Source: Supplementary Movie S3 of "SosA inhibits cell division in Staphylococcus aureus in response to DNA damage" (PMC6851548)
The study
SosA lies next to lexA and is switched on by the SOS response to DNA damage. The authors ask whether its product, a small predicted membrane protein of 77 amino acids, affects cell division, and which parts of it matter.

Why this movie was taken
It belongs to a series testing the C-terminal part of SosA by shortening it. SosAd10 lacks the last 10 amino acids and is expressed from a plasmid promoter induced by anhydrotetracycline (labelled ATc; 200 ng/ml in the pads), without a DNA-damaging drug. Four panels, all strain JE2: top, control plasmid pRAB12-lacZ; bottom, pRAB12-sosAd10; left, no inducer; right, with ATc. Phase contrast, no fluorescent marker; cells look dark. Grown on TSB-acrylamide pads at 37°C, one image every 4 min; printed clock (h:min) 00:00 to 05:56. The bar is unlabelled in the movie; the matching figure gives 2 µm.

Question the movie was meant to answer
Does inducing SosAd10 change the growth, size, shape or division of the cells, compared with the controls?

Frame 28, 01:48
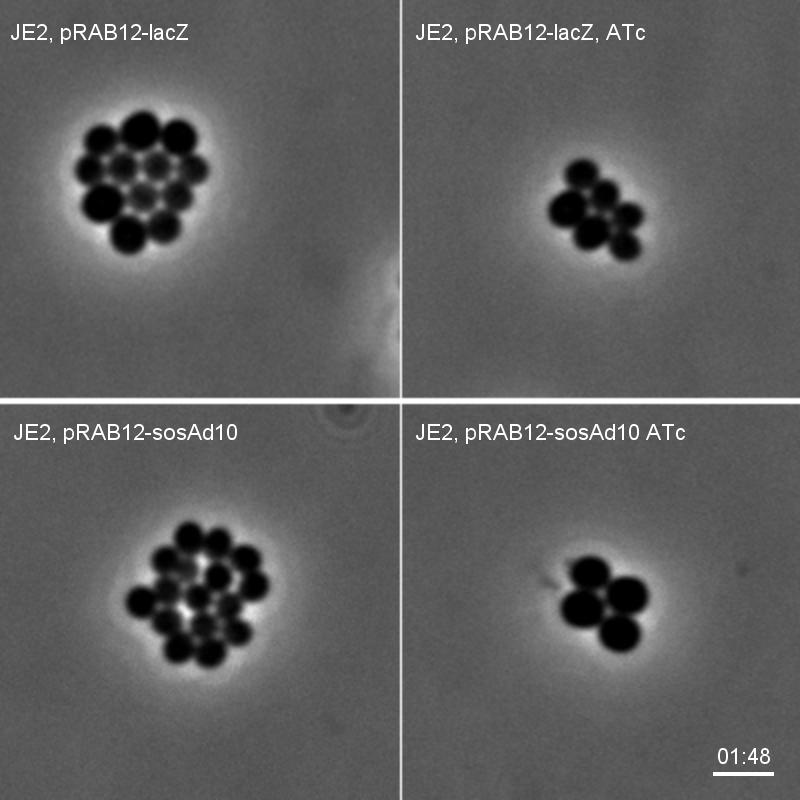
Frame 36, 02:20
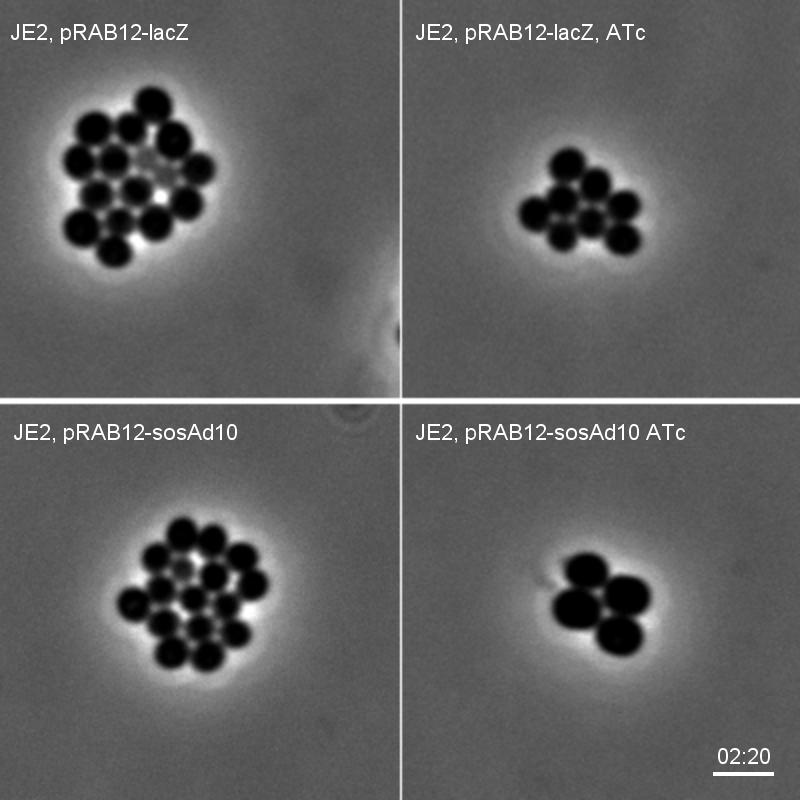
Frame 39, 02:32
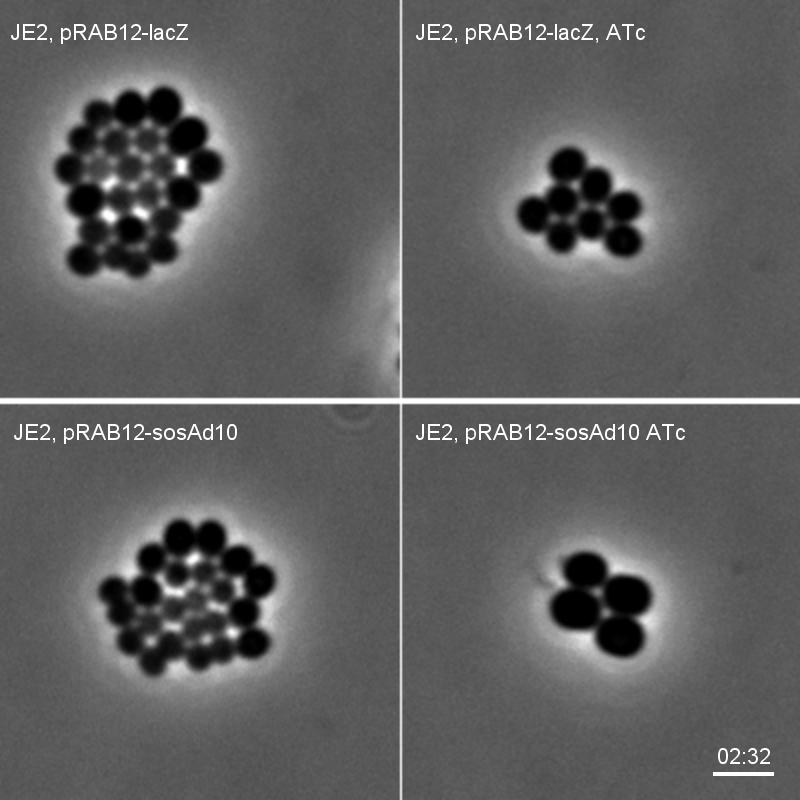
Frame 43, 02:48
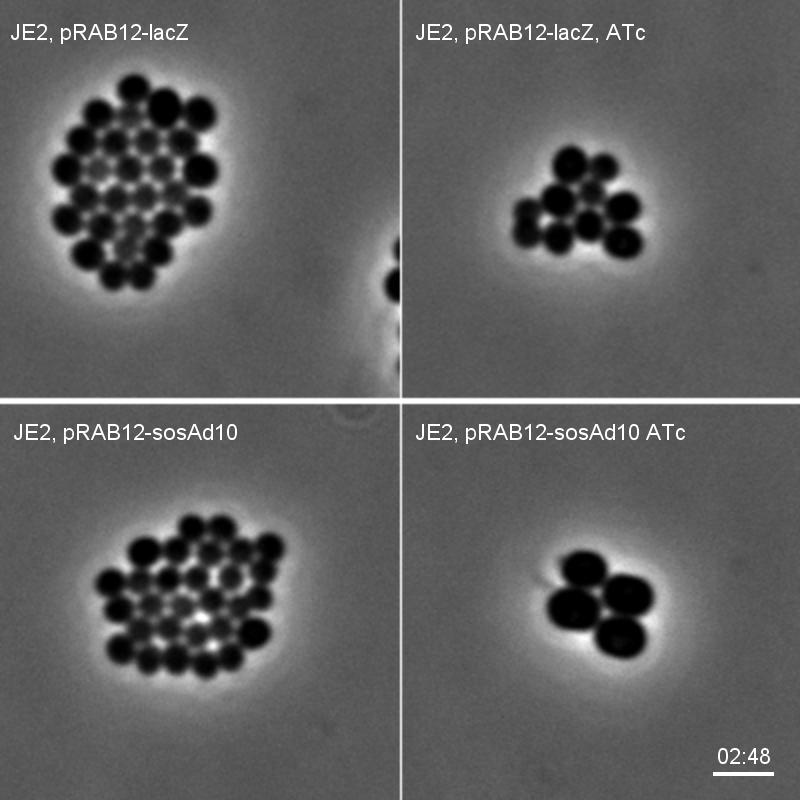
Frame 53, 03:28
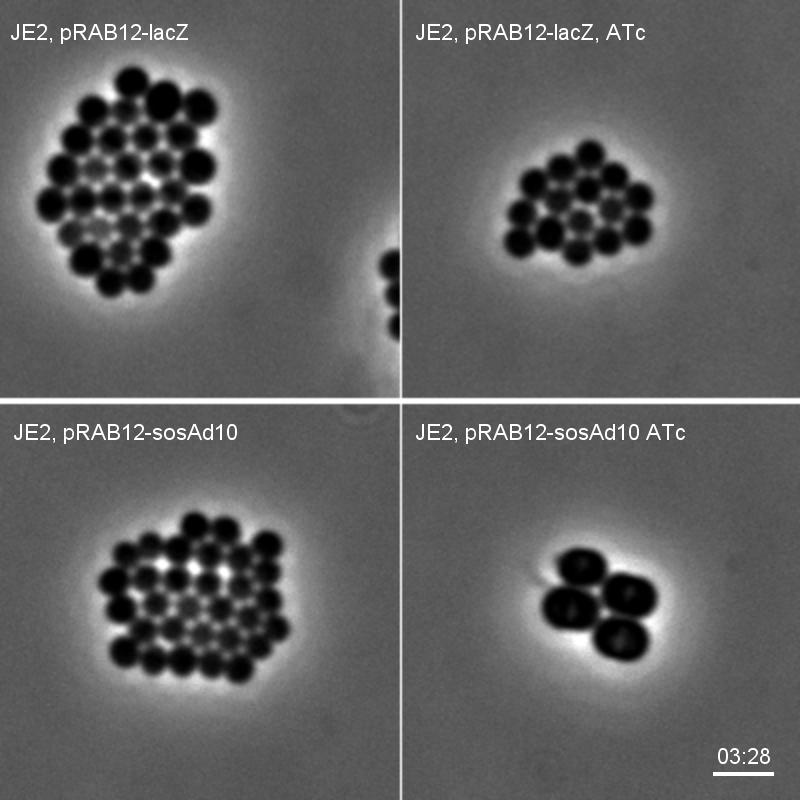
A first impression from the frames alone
Blocked cells lengthen along one shared axis, and the only late split falls across it. Seen: all four cells change from round to oval with roughly parallel long axes, and the one late split cuts across the long axis into two similar cocci. Known: S. aureus normally alternates division planes, and loss of FtsZ makes cells swell as spheres. Inference: the blocked cells may keep a chosen midcell and still put some wall synthesis there, so SosAd10 would act after plane selection. Contact within the tetrad could also align the axes, and there is only one tetrad.

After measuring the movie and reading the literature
Blocked staph cells stretch across their last division
In one small cluster of four touching staph cells whose division was blocked by a shortened SosA protein, all four swelled into nearly parallel ovals at right angles to their last division, and the only one that later divided was cut across its long axis; whether the block or the contact between cells sets that direction was not tested.

The decisive tests, isolated induced cells and a midcell marker in SosAd10 cells, do not exist in these movies. What follows rests on one tetrad.

The observation is real. After SosAd10 is induced, the starting pair divides once more and then stalls. Between 01:48 and 04:12, 4 of 4 cells go from nearly round (aspect ratio 1.11-1.17) to oval (1.29-1.43). They lengthen by 32-38% and also widen by 10-18%, so this is biased swelling. By frames 43 and 64 their long axes lie within 11 degrees of one another and at 82-88 degrees to the line joining sisters. One of the four splits between 04:12 and 04:16, across its long axis, into daughters differing by 4% in area; the other three never divide. Alignment is looser at 01:48 and at 05:56, when the two pairs lie about 30 degrees apart.

The direction is the normal one. In first pairs about to divide, 8 of 8 cells in four panels are slightly oval within 18 degrees of perpendicular to the pair line. Published work says S. aureus elongates perpendicular to its septum and each plane is perpendicular to the last. What differs here is how far cells grow without dividing.

The best reading, about 65%, is a block after plane choice with continued off-septal growth. The source paper concludes this for full-length SosA, from FtsZ, EzrA and GpsB at midcell and 89% incomplete septa. Its Fig. 5C prints this tetrad, described only as swelling. The nearest other result is FtsL depletion, which blocks septal plates and elongates cells.

Three things count against it. Every cell touches its sister, as do the normal pairs, so contact may set the axis (about 28%). In JE2 most sister divisomes are not aligned within 15 degrees, so agreement of both pairs is not expected from the plane rule alone. And the bright midcell patch, though centred, is transverse in 0 of 4 cells at frame 64, so it is no evidence of a septum. Midcell wall synthesis was not tested.

Elsewhere, one giant mitomycin-treated cell becomes oval with a transverse band but never splits, and its axis is 62 then 80 degrees from the sister line early on. Full-length SosA cells stay rounder and keep dividing.

Verdict: a true observation in four cells, with a plausible but untested cause, of a known kind. What is left as new is one late split along a held axis.

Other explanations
1. Contact steers the shape: sisters press along about 100 deg and bulge sideways; the split then follows the long axis. About 28% as the main cause. For: 4 of 4 cells touch a sister. The normal pairs with the same geometry (8 of 8) also touch, so they do not argue against contact. Not excluded.
2. Block before plane choice, as proposed for FtsZ loss (spherical swelling): about 5%. Against: oval cells and 1 of 1 orderly split. But the plane could have been chosen late from cell shape. I opened no paper testing FtsZ depletion.
3. Segmentation or phase-halo artefact: about 2% for the ovals (three thresholds agree), but a likely enough source of the bright patch.
Shared axis of the two pairs: in JE2 more than 75% of sister divisomes (n=70) differ by over 15 deg in 3D, so agreement in both pairs is not predicted by the plane rule alone. This counts somewhat for contact, flattening or 2D projection and against a pure plane-memory reading.

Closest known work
Nearest: PMC11988411 (opened, passages): FtsL depletion leaves a piecrust, blocks the septal plate and gives elongation and volume increase through PBP3/PBP4; it also cites FtsW depletion giving enlarged, elongated cells with unfinished septa. Same shape and stage; differs in cause (depletion, not SosA). Left as new: in one SosAd10 tetrad, the axis measured against the last division and one late symmetric split along it.
PMC6851548 (source, opened): same cells, and the post-placement block for full-length SosA.
PMC4557339 (opened): normal cells elongate with the longer axis perpendicular to the septum.
PMC7427965 (opened): each plane perpendicular to the previous one (mean deviation 6.7 deg, n=183); deviations here 2-8 deg at frames 43 and 64. Differs: sister planes usually do not align.
PMC11237401 (opened): phage Gp11, a small membrane protein, blocks division with more peripheral wall synthesis and multiple septa.
PMC9426605 (opened): PBP1 depletion enlarges cells, fewer complete septa, many misshapen.
PMC10602043 (opened): PcdA sets the orthogonal plane; background.

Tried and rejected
- First two automatic segmentations merged cells or filled the gaps between them; replaced by a check.
- Single-cell axes before frame 20 and in the fresh tetrads of a check: boundaries visibly wrong, not used.
- Mitomycin giant cell by watershed merged with neighbours; replaced by ellipse fits with 43-59 inlier rays.
- Bright patch as a septum marker: rejected, transverse in 0 of 4 cells at frame 64.
- Waist by half-width failed where cells touch.
- Random-axis probability (R>=0.97 in 0.4% of draws of four): not used as evidence, because the cells are sisters in contact.
- My earlier use of normal pairs as evidence against contact: withdrawn, since those pairs touch too.
- My earlier 'about three hours' for the held axis: corrected to about two, the span measured.

